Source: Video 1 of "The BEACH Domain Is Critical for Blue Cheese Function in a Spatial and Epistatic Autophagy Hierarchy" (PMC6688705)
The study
The authors examine Blue cheese (Bchs), a large Drosophila BEACH-domain protein related to human ALFY, and how it relates to the autophagy machinery in neurons, using mutants, drugs and live imaging.

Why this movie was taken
It is part of a live-imaging set comparing unstimulated neurons with neurons under different autophagy stimuli. Primary neurons from third-instar larval brains express, via the pan-neuronal driver elav-Gal4, GFP-bchs-1 (green, the longest Bchs isoform) and RFP-Atg5 (red, a marker of early autophagic compartments). This one should be the basal condition: complete culture medium, room temperature. One merged panel, single focal plane, deconvolved, one frame about every 10 min; the printed clock runs from 0 to 1 h 40 min. Scale bar 10 (presumably µm).

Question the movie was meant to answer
Where are the green and red signals in these living neurons, how do they lie relative to each other, and does this change over time?

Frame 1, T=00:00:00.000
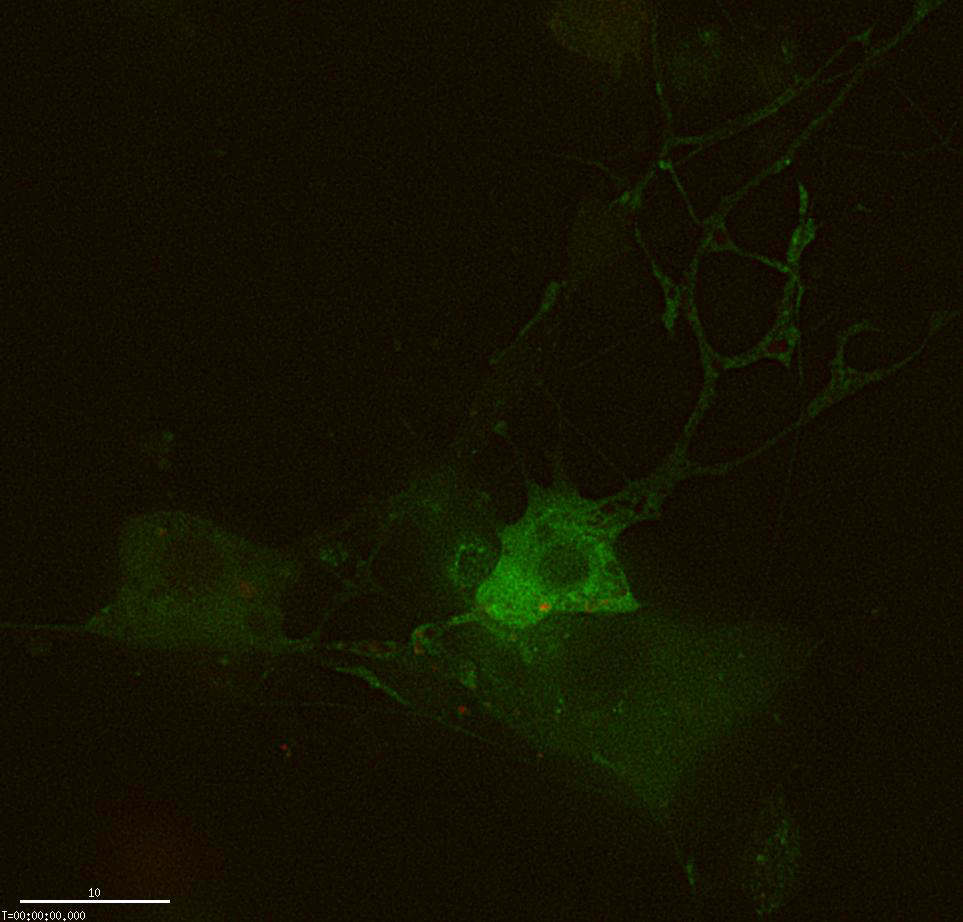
These primary larval brain neurons carry two parts of the autophagy machinery. Atg5 works, in other systems, in a complex that sits on the growing phagophore and helps attach Atg8 to its membrane, then leaves as the autophagosome closes, so RFP-Atg5 spots should report early compartments. Bchs is a huge BEACH protein; its relative ALFY is thought to scaffold the link between aggregated cargo and this machinery. The movie asks whether the two meet, and for how long, without an added autophagy stimulus.

At the start, most GFP-Bchs is spread through the cytoplasm. The brightest neuron has a finely mottled soma about 10 µm across, a darker nucleus that largely excludes the protein, and weaker signal continuing into its branched neurites. Dimmer neighbours probably express less or lie partly out of focus. RFP-Atg5 is sparse: one distinct spot lies at the edge of the bright soma, within Bchs-rich cytoplasm, with fainter patches along the same margin. Other Atg5 signal sits in pockets of neurite swellings where Bchs is low, and in isolated spots outside the soma.

This fits low basal autophagy, with Bchs not concentrated on most Atg5 structures. The overlap at the soma edge could be shared membrane or merely diffuse Bchs around an Atg5 compartment; one frame cannot tell.

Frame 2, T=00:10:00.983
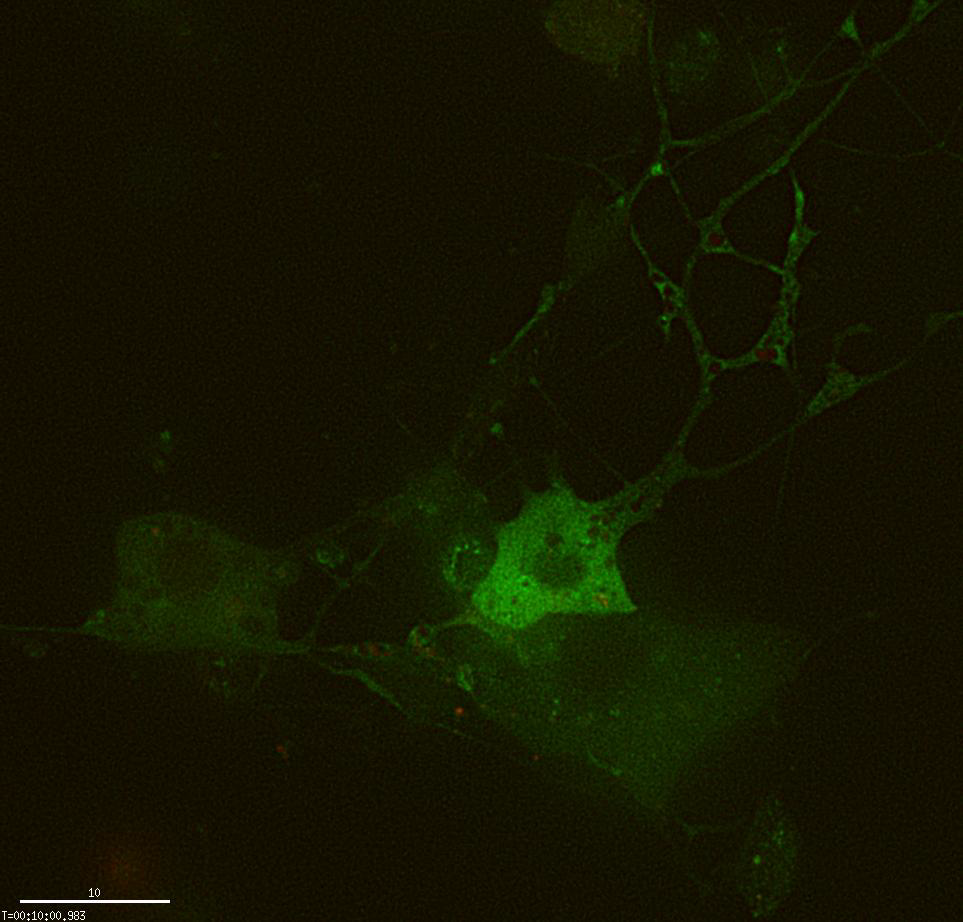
One of the bright soma's Atg5 compartments drops out of view within ten minutes, while those in the neurites stay put. The distinct Atg5 spot at the soma's edge is gone, leaving a diffuse RFP-Atg5 glow about 1 µm further along the margin, and a dimmer, irregular cluster lies nearer the soma's corner, close to where faint patches were before. The first compartment may have closed and shed Atg5, a step that takes minutes in other cells, or it may have been carried away. The glow and the changed nuclear outline make a move out of the focal plane at least as likely. Bchs did not gather at that site.

A round, Bchs-free vacuole now shows beside the nucleus, and the group at the neurite base, already present at the start, is clearer on the soma side. They are probably endolysosomal, and the same focus change could have revealed them.

In the neurite swellings, Atg5-positive pockets about 1 µm wide persist, with Bchs-containing cytoplasm around them rather than in them. Their size and persistence fit poorly with brief phagophores; some may be later, degradative compartments retaining RFP.

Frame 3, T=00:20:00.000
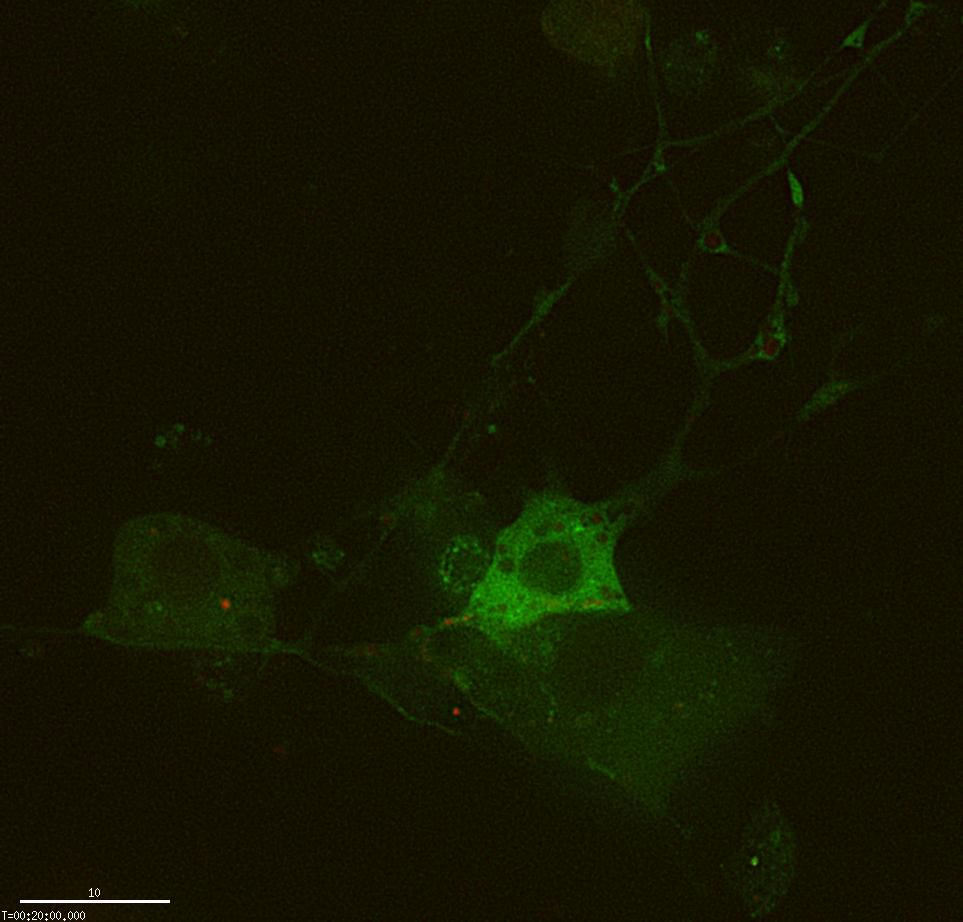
The large Atg5-containing compartments look increasingly like vacuoles, while compact Atg5 structures in the cell bodies come into focus. In the bright soma, more round, Bchs-poor vacuoles surround the nucleus and cluster at the neurite base, several with faint RFP inside. This resembles the neurite pockets and supports late, degradative compartments, where RFP resists acid better than GFP. However, the nucleus is wider and sharper while the neurites fade, so a focus shift probably exposes some of these vacuoles.

In one neurite swelling, two adjoining pockets have become a single rounder one, by fusion or by turning in the plane; the pocket at the nearby branch point is no longer visible.

Atg5 now forms a broken row along the soma's lower margin and into the adjoining process; some of these spots could be new phagophores. The neighbouring neuron's compact spot is probably not new: a diffuse RFP-Atg5 patch lay about 0.6 µm away ten minutes ago, so the same body has probably come into focus. Bchs does not concentrate on it, and the small bright Bchs focus among the neurite-base vacuoles lacks clear Atg5. A small, faint cell, by contrast, holds one compact focus carrying both signals, the clearest overlap here, although autofluorescence could mimic it.

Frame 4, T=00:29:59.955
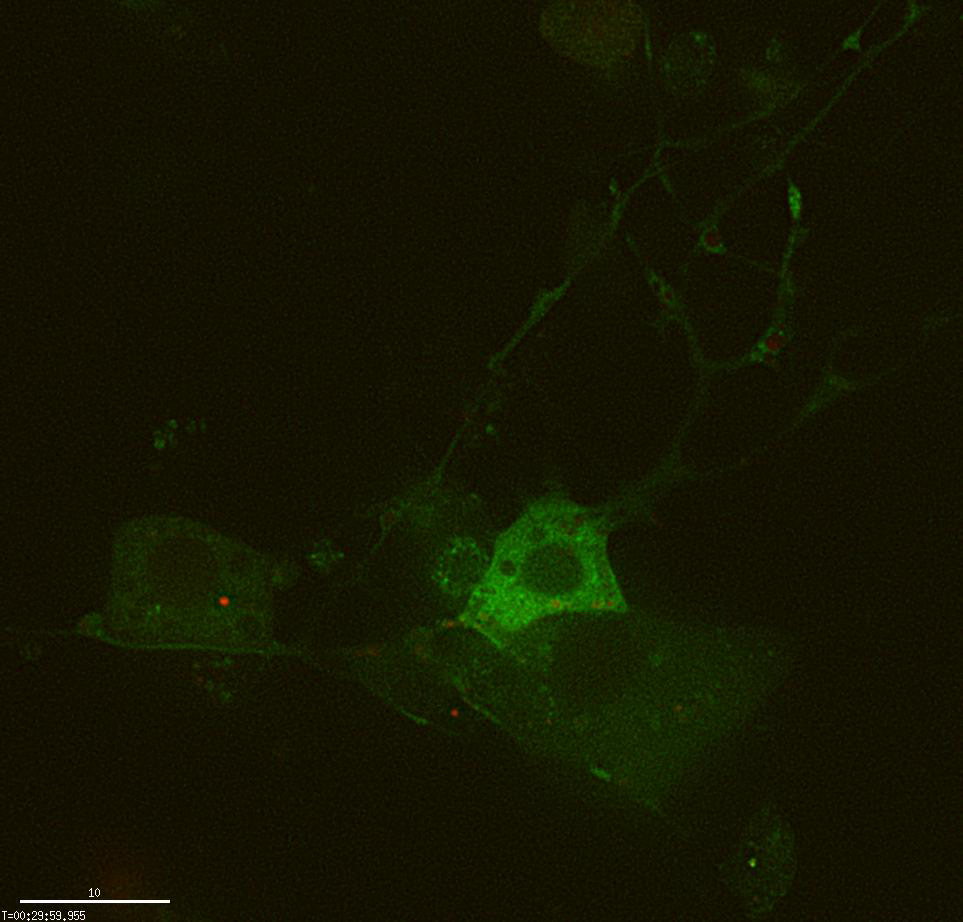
The compact Atg5 structures persist while the soma's vacuoles thin out. The neighbouring neuron's Atg5 spot and the isolated one outside the bright soma both hold position, with no Bchs gathering on either, and the isolated one has now done so since the start. Thirty minutes is long for a single phagophore, though still possible; a stalled structure or an RFP aggregate could also explain it.

Along the bright soma's lower margin, the Atg5 row has resolved into separate spots, still in Bchs-rich cytoplasm. Their overlap could again be diffuse Bchs. The small Bchs focus at the neurite base is dimmer and about 0.6 µm away, if it is the same one, and still lacks Atg5. Only one large vacuole beside the nucleus remains clear, with faint ones at the neurite base, supporting focus change as a major cause of their coming and going.

In the neurites, the large Atg5-containing pockets remain, and a smaller one in a neighbouring branch is now better defined. Fine Bchs grains lie around the largest pocket, suggesting nearby small vesicles or squeezed cytoplasm rather than Bchs entering it.

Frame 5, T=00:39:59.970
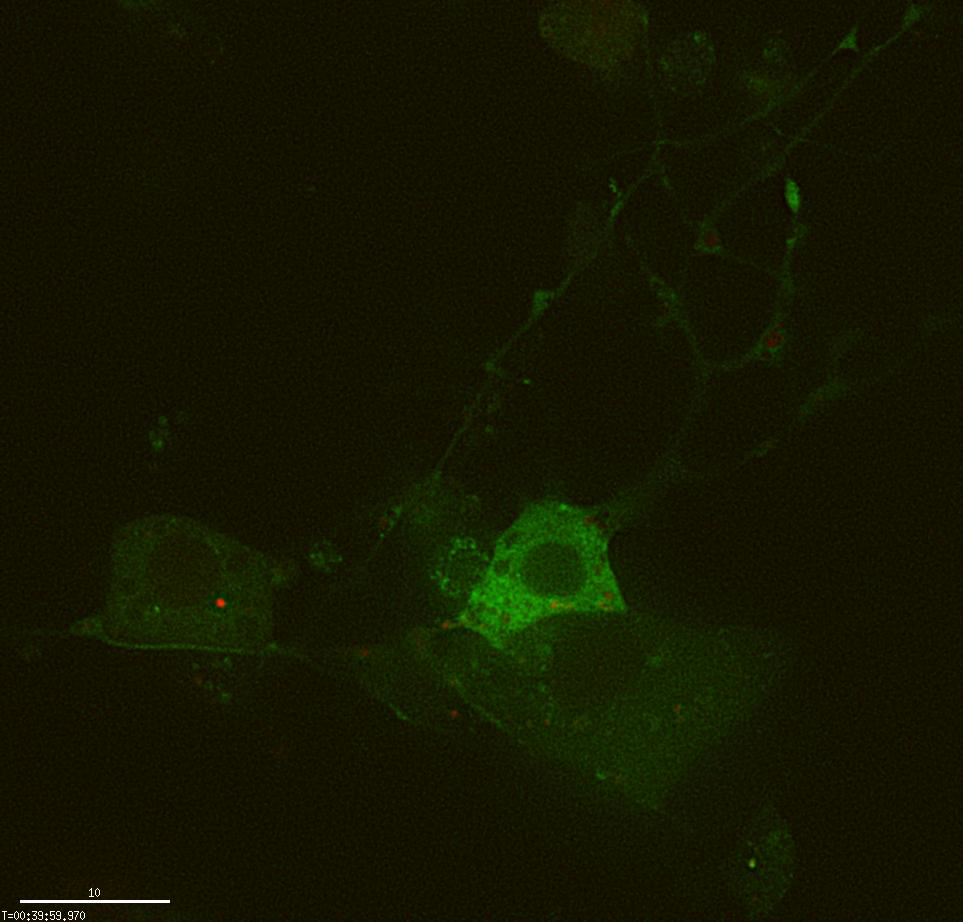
The bright neuron still carries RFP-Atg5 in Bchs-poor compartments, as ten and twenty minutes ago, now seen as two pockets at the neurite base and others along the nearby soma edge and corner. They look like the neurite pockets, so late, RFP-retaining compartments remain likely, though the slightly wider nucleus means focus contributes to which ones show. The Atg5 spot beneath the nucleus persists in Bchs-rich cytoplasm without a matching Bchs focus.

The neighbour's Atg5 spot shifts only a fraction of a micrometre. Twenty minutes of persistence favours a stable body or aggregate over a single phagophore. The faint cell's compact focus still carries both signals, although autofluorescence could mimic this.

In the neurites, one elongated Bchs-filled swelling has become a compact knob with a short stub, so local reshaping is likely. A bright Bchs dot beside it lies where one was visible at twenty minutes but not at thirty, so it is probably a fixed structure moving through focus rather than the tip of a new process. A new Bchs focus near the soma's upper edge carries no Atg5. The two largest Atg5 pockets stay put; the smaller one has faded.

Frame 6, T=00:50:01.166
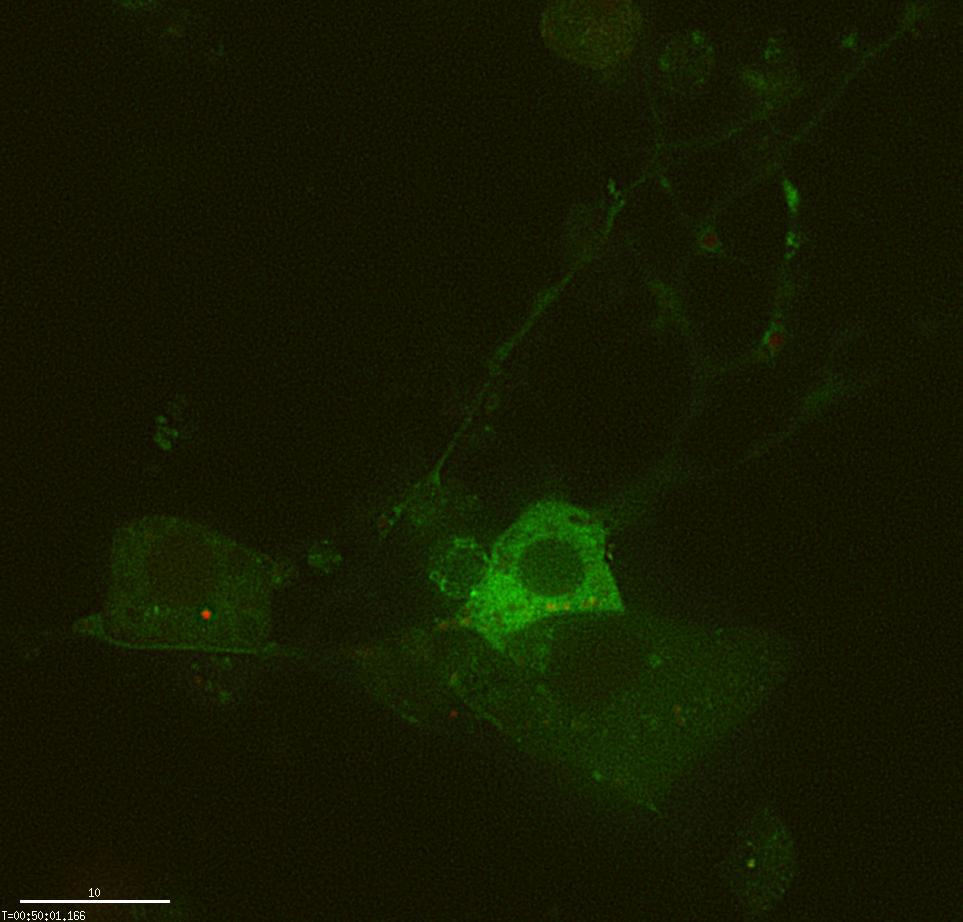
Some Atg5 structures in the cell bodies move while others, and the large neurite pockets, stay in place. The neighbour's compact Atg5 spot has moved about 1.2 µm within a soma whose outline barely changed, so the body is long-lived but not fixed in place. Slow transport or drift in the cytoplasm could explain this, and still no Bchs collects on it.

In the bright soma, the Atg5 pair beneath the nucleus keeps its place and is brighter, whereas the spots at the corner are replaced by one or two lying about 0.5 to 1 µm further in. The corner spots may have moved inward or been exchanged; ten-minute sampling cannot tell. Some overlap Bchs, but without a distinct Bchs focus. The neurite-base pockets now appear as an elongated, Bchs-poor vacuole with little RFP, perhaps merged or refocused.

A Bchs-bright patch flanks one neurite Atg5 pocket, which suggests neighbouring membrane rather than shared content. The faint cell's dual-signal focus persists. The Bchs dot beside the neurite is lost from view again and the nearby swelling has flattened. Many neurites dim as well, so focus probably explains much of this.

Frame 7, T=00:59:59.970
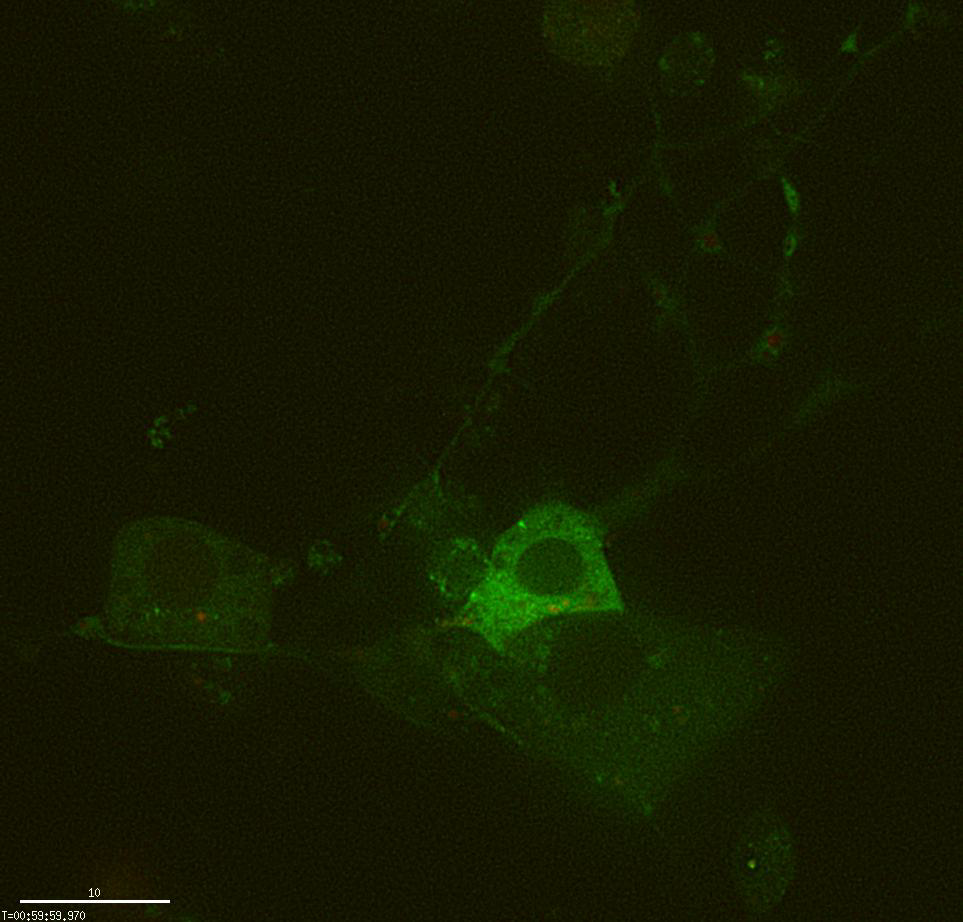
Bchs and Atg5 still mostly concentrate at different places. A compact Bchs focus has appeared at the upper edge of the bright soma, away from the neurite base, with no Atg5 on it. It could be a Bchs-coated vesicle or a membrane fold at the cell surface. The Atg5 row beneath the nucleus persists with its spots slightly rearranged, so it is a lasting cluster, though individual compartments may still be exchanging. Overlap there remains within general Bchs-rich cytoplasm.

The elongated vacuole at the neurite base is no longer visible while the nuclear outline is little changed, so it may have moved or collapsed, although a small focus shift remains possible.

The neighbour's Atg5 body moves only about a third of a micrometre and looks dimmer; partial loss of Atg5, bleaching or defocus could each explain that. Both large neurite pockets stay anchored, one now less regular in outline. In a nearby swelling, Bchs surrounds a small hollow, probably another vacuole. The faint cell's dual-signal focus persists, now clearly beside a dark vacuole.

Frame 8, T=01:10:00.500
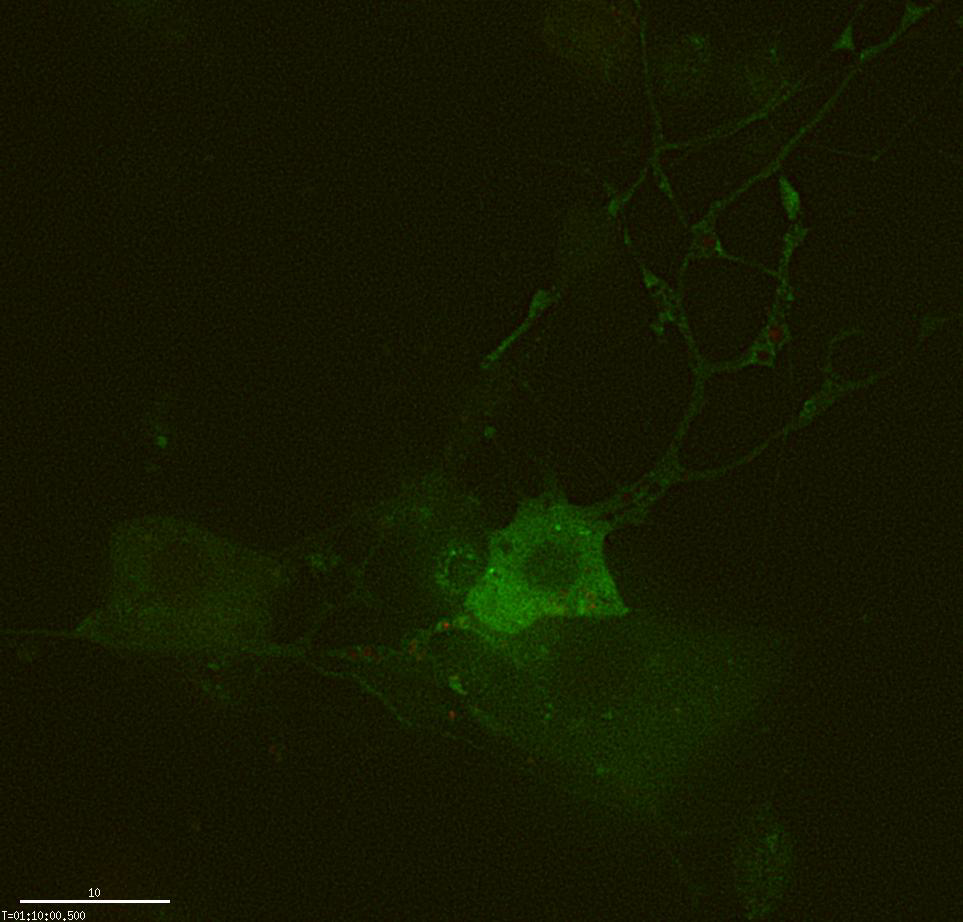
The neurons mainly show a different depth here: nuclear outlines blur while the neurites sharpen together, so the plane has probably moved toward the substrate. The loss of the neighbour's Atg5 body and of the faint cell's dual-signal focus therefore says nothing about turnover. Bchs-poor vacuoles, some with faint RFP-Atg5, are visible again at the neurite base, so their absence ten minutes ago was probably focus rather than collapse.

This plane shows the Atg5 compartments of the thin process beside the bright soma clearly again, several of them in Bchs-poor pockets. The compact spot nearest the soma, next to a Bchs patch, lies within about 0.3 µm of where it was at twenty minutes, and the groups farther along match sites already occupied at the start. They look parked rather than in transit, although individual compartments may have been exchanged.

The large neurite pockets remain. The irregular one now shows two adjoining pockets, but only one is rich in RFP-Atg5, whereas both were at the start. The second could be an original pocket or a separate vacuole, so whether two pockets fused at twenty minutes stays open. Small Bchs foci in the upper soma and at its edge still lack Atg5, so the two proteins remain largely separate.

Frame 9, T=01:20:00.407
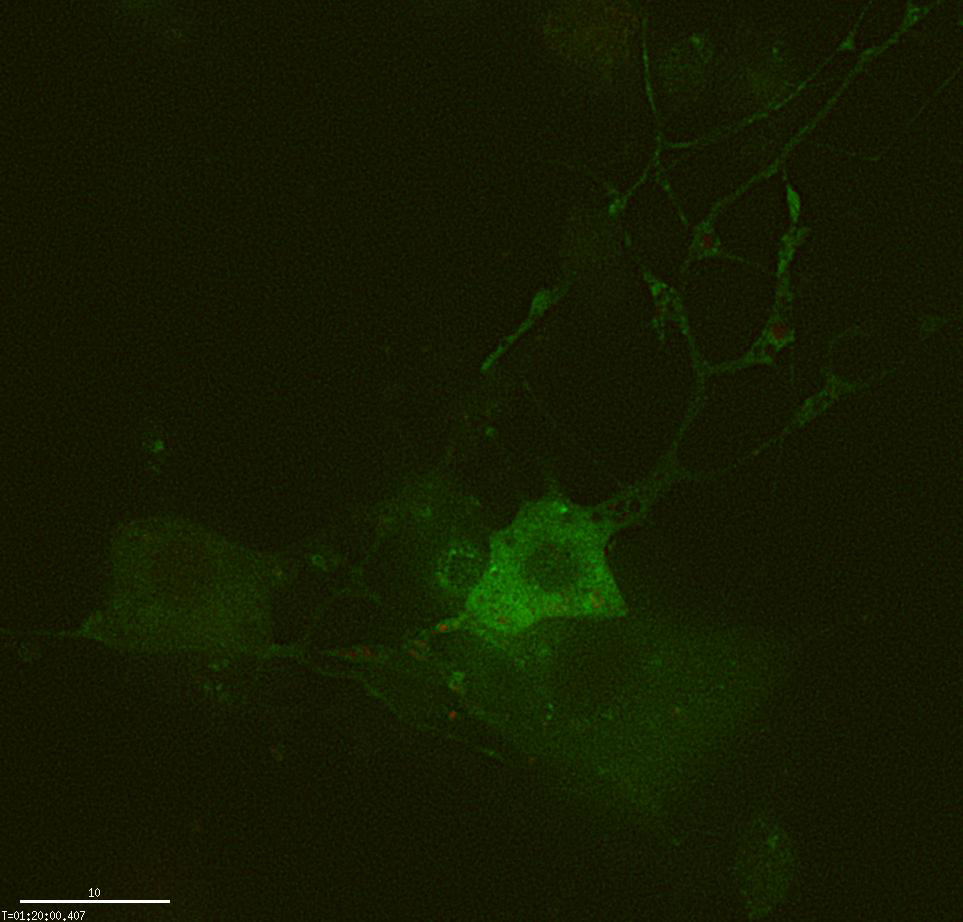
The Atg5 compartments in the thin process beside the bright soma remain parked: the compact spot nearest the soma and the groups farther along keep nearly the same places for another ten minutes. Individual compartments could still have exchanged between frames.

At the neurite base, the Bchs-poor vacuoles now appear as several distinct round profiles with Bchs-containing cytoplasm between them and only faint RFP inside. The nucleus is sharper and the branches dimmer, so a focus shift probably contributes. In the neurites, the larger Atg5 pocket stays anchored but is dimmer, and its partner, already poor in RFP, looks like a small, dark vacuole; both are compatible with a slight tilt or focus change. A nearby swelling looks more vacuolated, with faint Atg5 in its gaps.

The Atg5 cluster at the soma's lower corner persists, and a fainter spot appears in the adjoining lobe. The Bchs focus at the soma's left edge also persists, and another stands out near the upper edge, both without clear Atg5. Bchs-rich foci and Atg5 compartments thus remain largely separate.

